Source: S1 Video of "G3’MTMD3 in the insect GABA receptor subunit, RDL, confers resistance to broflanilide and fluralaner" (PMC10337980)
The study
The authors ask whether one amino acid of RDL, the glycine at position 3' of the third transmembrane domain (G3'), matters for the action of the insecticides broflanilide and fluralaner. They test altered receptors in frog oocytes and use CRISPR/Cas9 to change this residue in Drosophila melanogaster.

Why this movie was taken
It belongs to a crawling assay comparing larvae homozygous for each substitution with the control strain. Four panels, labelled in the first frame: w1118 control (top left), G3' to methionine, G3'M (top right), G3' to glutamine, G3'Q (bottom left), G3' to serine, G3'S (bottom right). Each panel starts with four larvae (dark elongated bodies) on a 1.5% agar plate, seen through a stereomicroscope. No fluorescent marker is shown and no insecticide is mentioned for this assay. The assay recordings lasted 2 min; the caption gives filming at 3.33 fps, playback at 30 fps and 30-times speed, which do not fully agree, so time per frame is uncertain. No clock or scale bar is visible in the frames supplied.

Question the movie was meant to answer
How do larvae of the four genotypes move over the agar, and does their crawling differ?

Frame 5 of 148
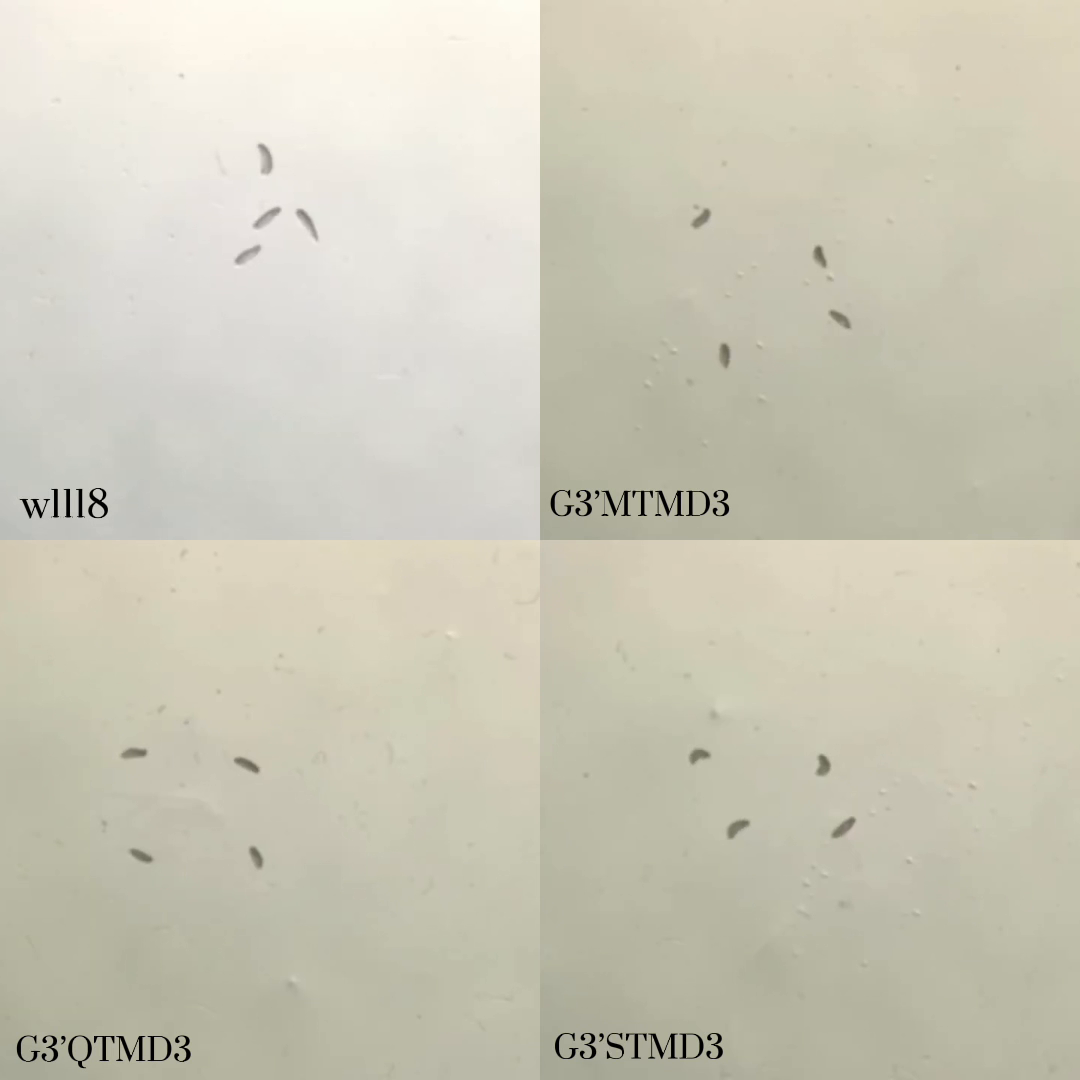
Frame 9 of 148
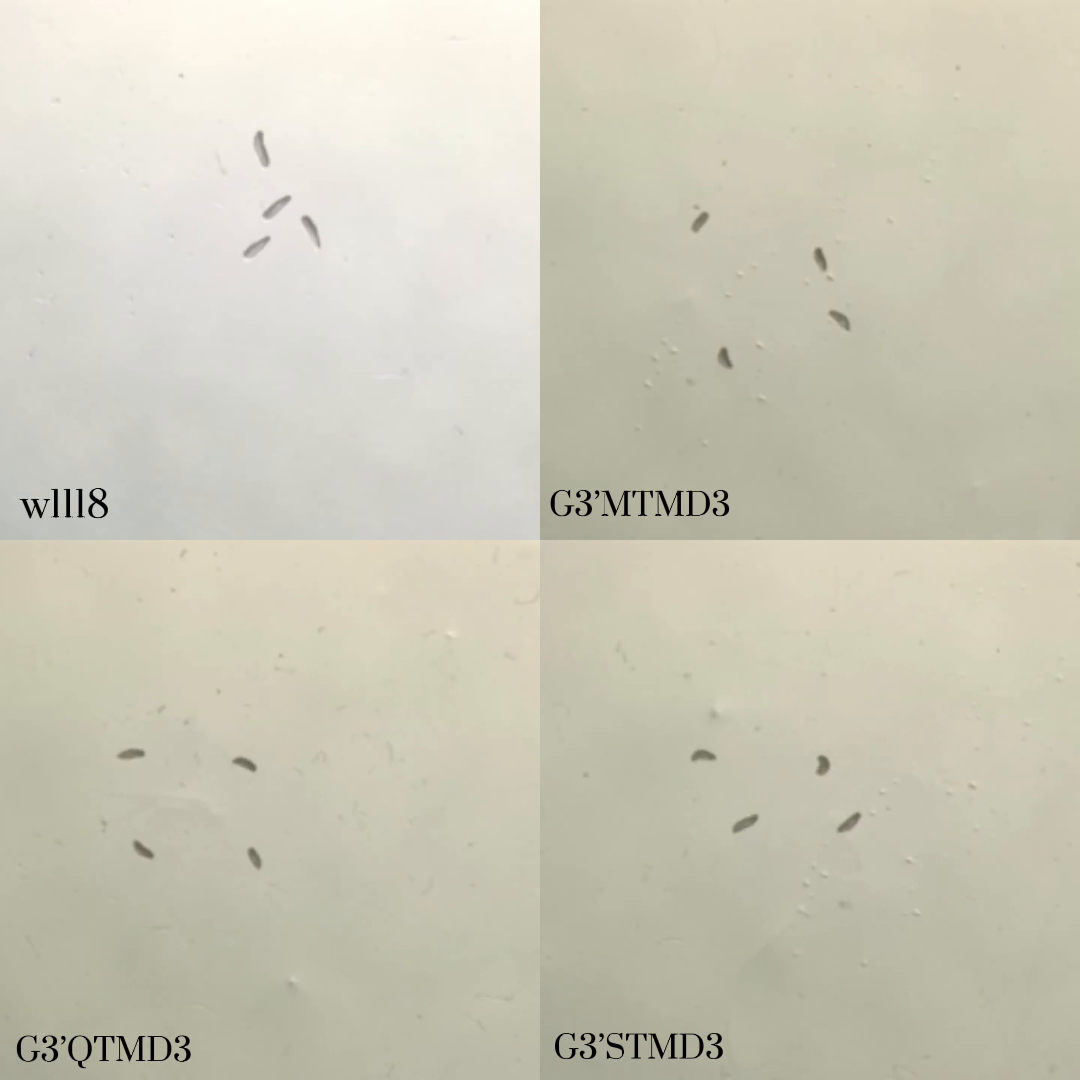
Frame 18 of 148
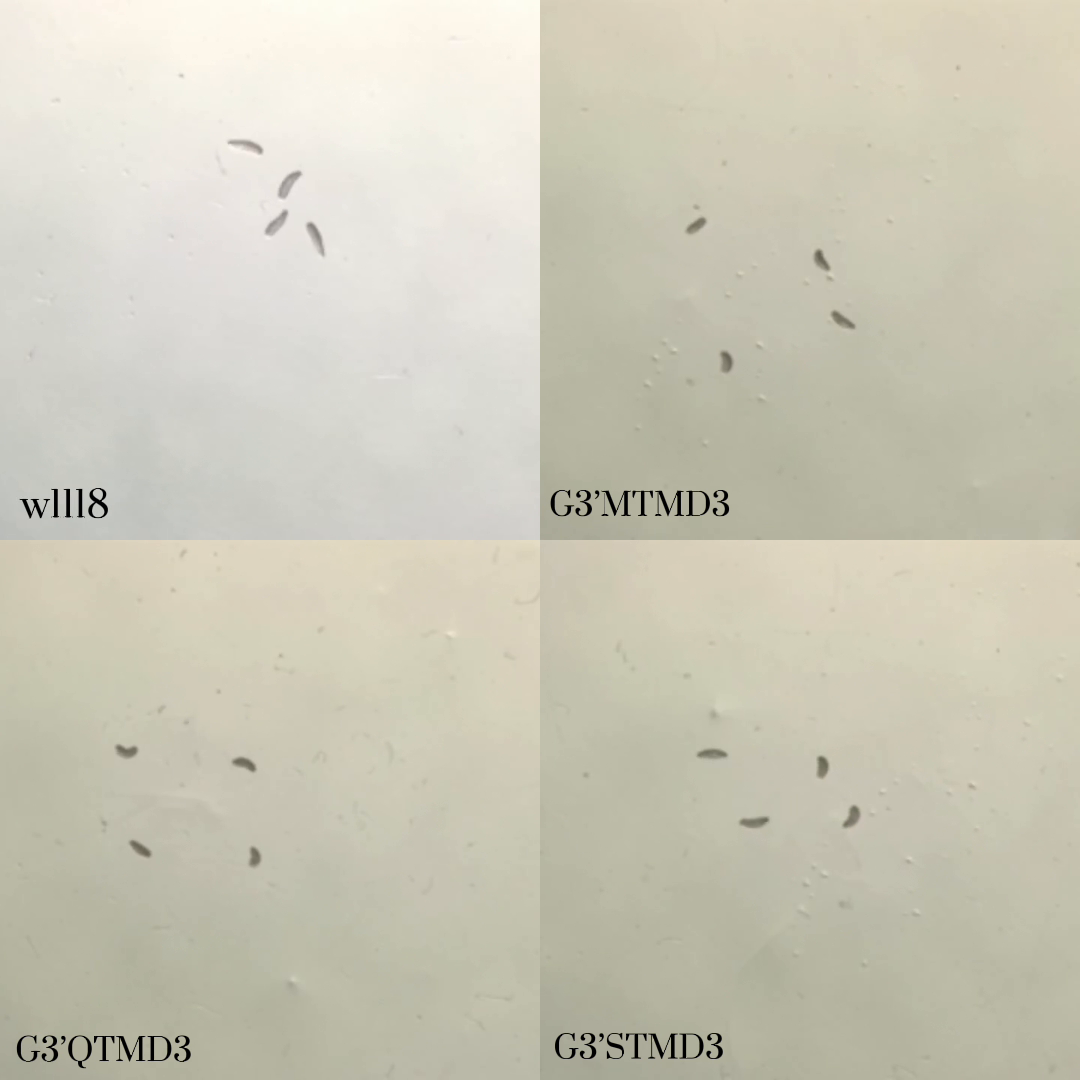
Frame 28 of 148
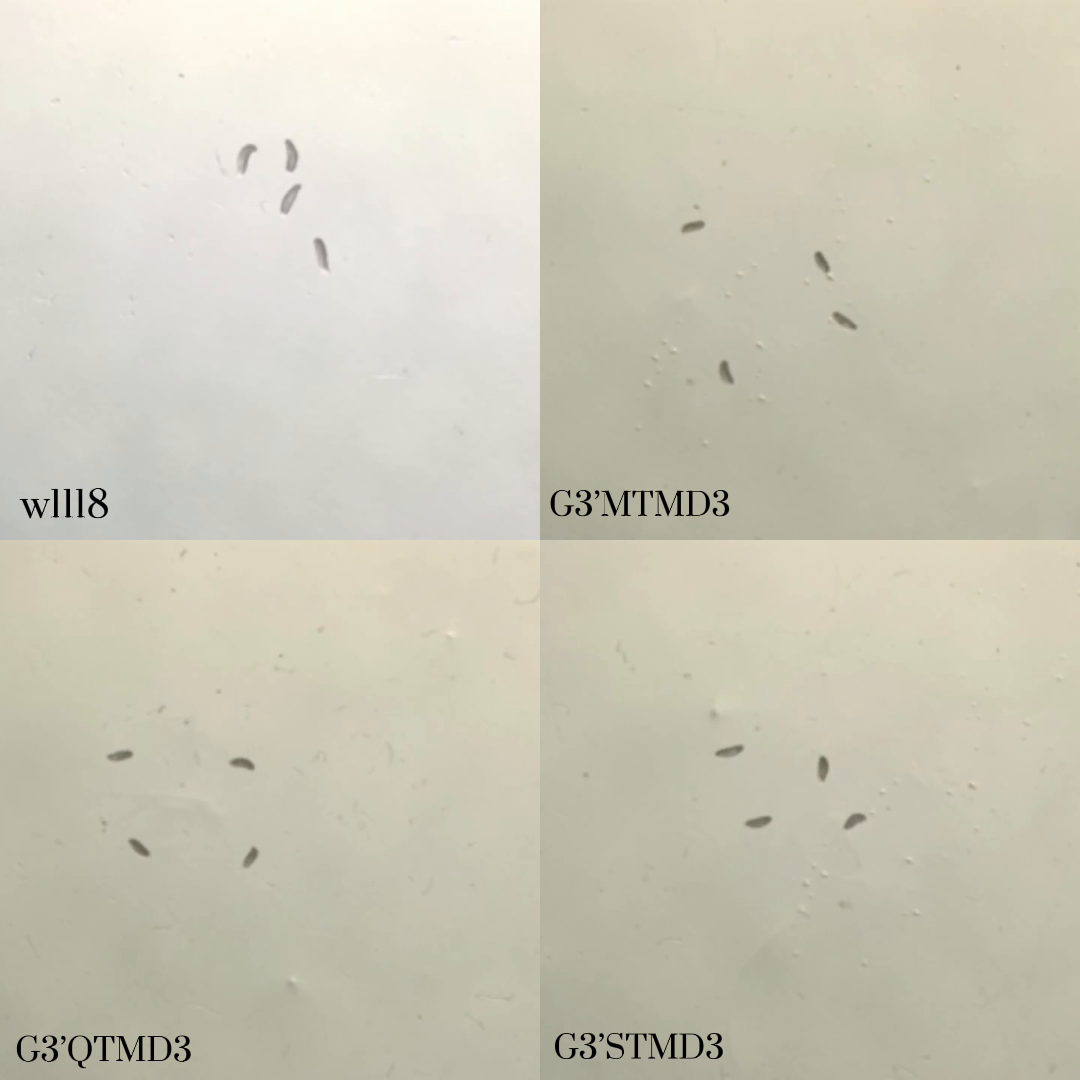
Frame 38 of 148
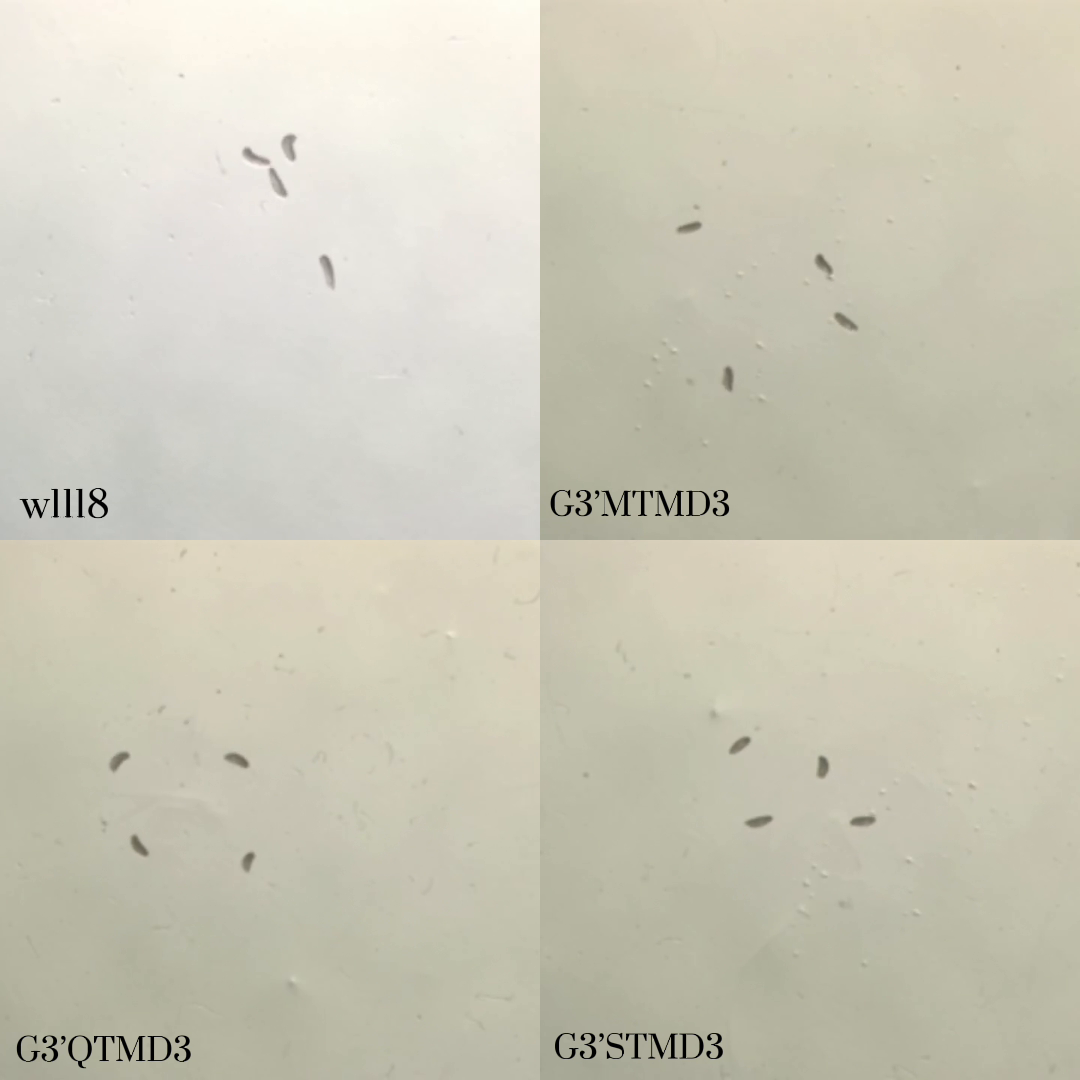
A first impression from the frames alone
Mutant larvae bend and recover but rarely go on to a run. Seen: mutant larvae repeatedly arch, curl, reopen and take new headings almost in place. Control bends usually lead into travel, for example the deep fold at frame 79 that becomes a run by frame 89. Established: turning uses one-sided contraction of front segments, while runs need symmetric tail-to-head waves. Inference: the altered RDL may spare steering circuits more than the start or repetition of waves. Low drive or poor condition would look similar.

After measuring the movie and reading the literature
Mutant fly larvae bend normally but barely travel
In one film, all 12 fly larvae with an altered GABA receptor travelled less than all 4 normal larvae while 10 of the 12 went on bending, but their bends were followed by no less movement than other moments, so the slow crawling already reported by the authors explains the missing runs.

A fly larva explores by alternating runs, driven by waves of contraction, with bends that choose a new heading. The first reader saw larvae with a changed RDL GABA receptor bend and reopen without running on, and proposed that steering is spared while the start or repetition of waves is damaged. Waves cannot be resolved in this film, and there is no age-matched control, stimulation or rescue, so that mechanism is untested.

The bends are real. Mutant larvae form deep curves, open, and may curve the other way. Ten of 12 make at least four bends over 45 degrees per 100 frames; M2 and Q3 hardly bend. The rate is not significantly different from control. Travel is low in 12 of 12 mutants: 1.0-6.1 body lengths against 8.4-10.9 in 4 of 4 controls. Runs fill 71% of control frames, 3% in M, none in Q, but 19% in S, so 'rarely run' is too strong for S.

The link between bend and run is where the reading weakens. Appreciable travel followed 9 of 9 control bends, 3 of 26 in M, 3 of 23 in Q and 16 of 27 in S, yet travel was as rare at any other moment in M and Q. Against shifted times, travel after bends was 1.02, 1.05 and 1.28 times chance in M, Q and S. Leaving out the opening of the bend gave 0.95, 1.02 and 1.30; a planted 75% deficit was detected in all panels, though a 50% deficit would be missed in S. Mild effects remain possible.

The simplest account is weak propulsion with bending largely kept. In 7 of 8 M and Q larvae the leading end moves at least 1.8 times as much as the trailing end, in none of 4 controls. But the leading end also moves less than in most controls, and mutants that bend more also travel more (rho 0.66, n=12), so steering is not cleanly separate. Condition matters: mutants are about 0.7 times control length with no size overlap, and die within a week.

The paper already reports the slow crawling in 20 larvae per genotype and plots these paths. Rdl knock-down is known to impair larval movement and reduce size, and slow crawling with more bending is known from other neuronal manipulations. What is left is a description of bending in 12 point-mutant larvae.

Verdict: a new case of a known kind, of low interest. The bend-to-run defect is not supported; selective sparing of steering is untested.

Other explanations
1. Poor condition, young age or small size. For: length about 0.7x control, with no overlap (longest mutant 25.1 px, shortest control 30.4 px), so size cannot be matched; all homozygotes die within 7 days; no larval age in the crawling Methods. Against as sole cause: deficit remains per body length; within mutants length does not predict travel (rho 0.17, p=0.60, n=12, narrow size range); M survives best early yet crawls slowest. Likely contributor, about 50% (overlaps the best explanation).
2. Selective failure to pass from bend to run. For: raw bend-to-travel 3/26 and 3/23 against 9/9. Against: equal to base rates, ratios 1.02 and 1.05; a planted 75% deficit would have been seen. A mild deficit in M is not excluded (0.95 at lag 4, p=0.17). About 7%.
3. Selective loss of symmetric waves with steering circuits spared. For: bending kept in 10/12. Against: bend motion and travel rise together across mutants; waves are not resolved. About 20%, overlapping the best explanation; untested.
4. Tonic shortening from lost inhibition. For: length is reduced more than area divided by length. Against: young larvae may be stubby, and blur widens small bodies. About 10%.
5. Scale, drift or tracking artefact. Against: zero drift, no end swaps, same scale bar in all Fig 4C panels and matching tracks. Under 3%.

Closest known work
Nearest: PMC5429570 (opened in part): neuronal Rdl RNAi causes severe larval locomotor defects, with similar pan-neuronal and motor-neuronal profiles, and smaller larvae. Same: poor locomotion and small size with less Rdl. Differs: third instar, RNAi, stride-based profile. Left as new: only the description, in 12 point-mutant larvae of one film, that bending continues while travel is low.
PMC10337980 (source, opened in part): same larvae, low speed and tracks; no bend analysis found.
PMC6805931 (opened in part): activating Traffic Jam/Per neurons lowers speed and wave number, raises body angle and gives frequent head casts; activating three GABAergic neurons per segment slows without changing body angle. Same kind of dissociation, other means.
PMC4829418 (opened in part): activating GABAergic GDL neurons paralyses the abdomen while the thorax still moves. Differs: activation, not receptor change.
PMC4446794 (opened in part): robo mutants crawl in extended runs without pause turns, the reverse dissociation.
PMC4938655 (opened in part): a driver line gives zig-zag crawling with continual head casts.
PMC12088524 (opened in part): silencing GABAergic neurons collapses rhythm in isolated posterior segments.
PMC11965661 (opened in part): first-instar networks have more activity that fails to spread; a stage confound.
PMC12623761 (opened in part): Rdl overexpression or Gad1 knock-down shifts a locomotor critical period; seizure read-out, not crawling bends.
PMC11122182 (opened in part): a second G335M line, adult-lethal when homozygous; crawling not found in the passages read.

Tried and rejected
Travel deficit specific to bends: none at 8, 12 or 20 frames or with a 4-frame lag; the test finds planted 75% losses in every panel but not 50% losses in S. Higher mutant bend rate: not significant at three thresholds. Side alternation: significant at one of three thresholds. Size matching: impossible, no overlap. Unmasked phase-correlation drift: invalid, replaced by a masked test. Body-length change as a stride read-out: 2-7% in all panels when straight, sampling too coarse. Centroid speed bent versus straight: nearly equal in M and Q, but bending shifts the centroid, so not used. Control data are thin: 9 scorable bends, 5 from one larva, frames 40-63 mostly lost. Searches found no paper on bends without runs in Rdl mutants; openly licensed papers only.

